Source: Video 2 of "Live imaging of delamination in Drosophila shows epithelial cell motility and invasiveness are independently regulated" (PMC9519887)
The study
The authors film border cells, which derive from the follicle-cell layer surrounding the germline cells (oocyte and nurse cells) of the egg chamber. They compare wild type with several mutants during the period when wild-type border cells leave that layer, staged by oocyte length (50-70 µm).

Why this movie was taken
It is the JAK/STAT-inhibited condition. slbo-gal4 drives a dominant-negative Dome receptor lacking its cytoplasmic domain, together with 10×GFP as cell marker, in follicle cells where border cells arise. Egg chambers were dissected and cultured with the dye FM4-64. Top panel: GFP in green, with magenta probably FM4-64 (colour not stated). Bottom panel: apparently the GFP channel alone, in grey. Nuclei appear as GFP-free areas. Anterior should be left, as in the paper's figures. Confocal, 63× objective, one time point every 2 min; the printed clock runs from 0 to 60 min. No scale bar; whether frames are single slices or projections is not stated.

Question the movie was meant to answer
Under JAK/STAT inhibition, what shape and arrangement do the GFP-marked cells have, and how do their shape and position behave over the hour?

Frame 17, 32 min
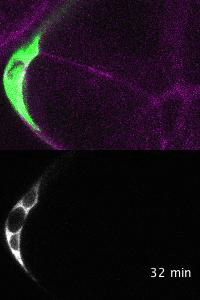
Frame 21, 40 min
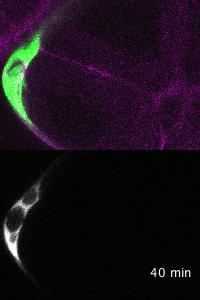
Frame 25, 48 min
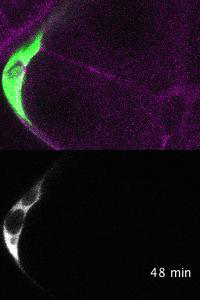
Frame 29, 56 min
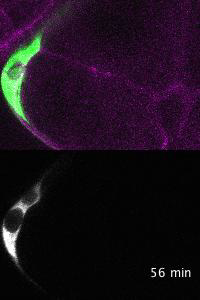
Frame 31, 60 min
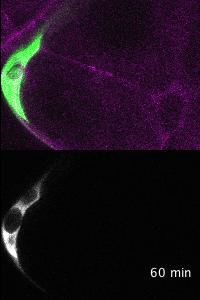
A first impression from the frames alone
The middle space becomes a ring-like profile: a dark, FM4-64-tinged rim around a weakly GFP-positive core. In the merged view the middle space is first a dark cap or comma. From about 42 min it is a nearly closed dark ring around a core with some GFP, and it stays so to 60 min. In the GFP-only view the space is simply dark, so the core signal is faint. The flanking nuclei show no such ring. An interphase nucleus in a marked cell should not have a GFP-poor rim around a brighter core. A separate, weakly labelled cell with its own membrane, probably a polar cell held in the row, fits better and bears on whether a signal source sits among the marked cells. GFP from another depth showing through, or the different contrast of the two views, could also produce the ring.

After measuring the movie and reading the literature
Ring-shaped space is a stacked-image effect
In this one film of signalling-blocked fly ovary cells, the ring seen in a dark space is really an open arc in a view that appears to add several depths together, while the matching single-depth view shows an evenly dark oval, possibly a poorly labelled polar cell.

Not testable here: the raw optical sections and any polar-cell or DNA stain. Cause and cell identity are therefore inferences, from one egg chamber.

Anterior polar cells secrete the JAK/STAT ligand that turns neighbours into border cells. A polar cell caught in this receptor-blocked row would place the signal source among cells that cannot respond. The first reader inferred such a cell from a ring appearing after 42 min.

Seen: in the merged panel the dark cap becomes a larger dim oval with a darker upper edge. The ring does not hold up. A trough on all eight rays occurs in 0 of 10 frames from 22 to 31; most have three, and earlier frames already had three to five. The magenta tinge is mostly missing green: red exceeds the centre at only 4 of 32 late trough positions. In the lower panel the same space has no brighter core in 10 of 10 late frames.

Inferred: the top panel is a bright projection. Its pixels can be saturated where the slice is dark, and sections were taken 2.5 um apart. Fig. 5B1, labelled a Z stack, matches the merged panel of Video 10 at 0 min, including a ring-like nucleus within a marked cell. Fig. 3 Z stacks contain similar profiles. Thus ringed spaces occur in this paper's stacks and do not identify a cell. Ring or arc profiles occur in 2 of 4 other movies opened.

Against this reading, the top panel is dimmer than the slice in 5% of bright slice pixels here and in 15-23% in three other movies, so the panels differ in scaling in ways I cannot reconstruct, and Fig. 5A1 does not match Video 9. The cause of the change is untested: the third nucleus shrinks in the slice while the middle space grows, consistent with z shift or movement, and dimming may contribute.

The polar-cell idea has separate, modest support. The space is darker than both neighbours in 31 of 31 frames, although a nucleus leaving the plane inflates one comparison, and size alone could cause the difference. Fig. 2B shows magenta speckle inside it but no label. I give a polar cell about 60% and a marked-cell nucleus 35%.

The nearest paper opened is the source itself; PMC4938652 marks polar cells when STAT is reduced. Nothing biological is left as new. The ring is a display artefact, about 88% likely.

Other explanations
1. Nucleus of a marked cell under the same projection effect, about 35% for what fills the space. FOR: smooth outline; Fig. 5B1 shows a ringed nucleus in a GFP-marked extension. AGAINST: darker than both flanking nuclei in 31 of 31 frames.
2. A weakly GFP-positive cell with its own FM4-64 membrane, as inferred from the ring, about 5%. FOR: 4 of 32 late trough positions have a red excess; Fig. 2B has magenta speckle inside the space. AGAINST: 28 of 32 have none, and the slice has no core in 10 of 10 frames.
3. Bleaching or GFP loss alone as the cause of the change, about 10%. FOR: upper-nucleus slice GFP falls from 55 to 26. AGAINST: the hole sizes also change; the bright cytoplasm is saturated and cannot test it.
4. A real nuclear-envelope ring, under 3%. AGAINST: absent from the slice.

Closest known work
PMC9519887 (opened) is nearest: same row in single slices, Z stacks with ringed nuclei, polar-cell centre used for tracking. It does not name this cell or discuss the ring. What is left as new is only the check that this movie's ring is an open arc confined to one panel.
PMC4938652 (passages opened): Stat92E RNAi disrupts motile-cell specification with polar cells marked in Fig. 1E (not viewed). Same biology; fixed tissue, different perturbation.
PMC9473917 (passages opened): two polar cells per pole from stage 5 as the only Upd source; different experiment.
Ghiglione et al. 2002 was seen only as a citation, not opened.

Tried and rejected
Closed trough: 0 of 10 late frames. FM4-64 peak: 4 of 32 late positions. One image at two gains: rejected by panel-to-panel scatter. Pixel-noise correlation between panels, about 0.02, was uninformative. First mask failed late. Earlier reading that Video 10 has no ring was wrong: frame 1 has one in the extension. Searches for slbo-Gal4 exclusion from polar cells gave no usable hit; that premise rests on field knowledge.

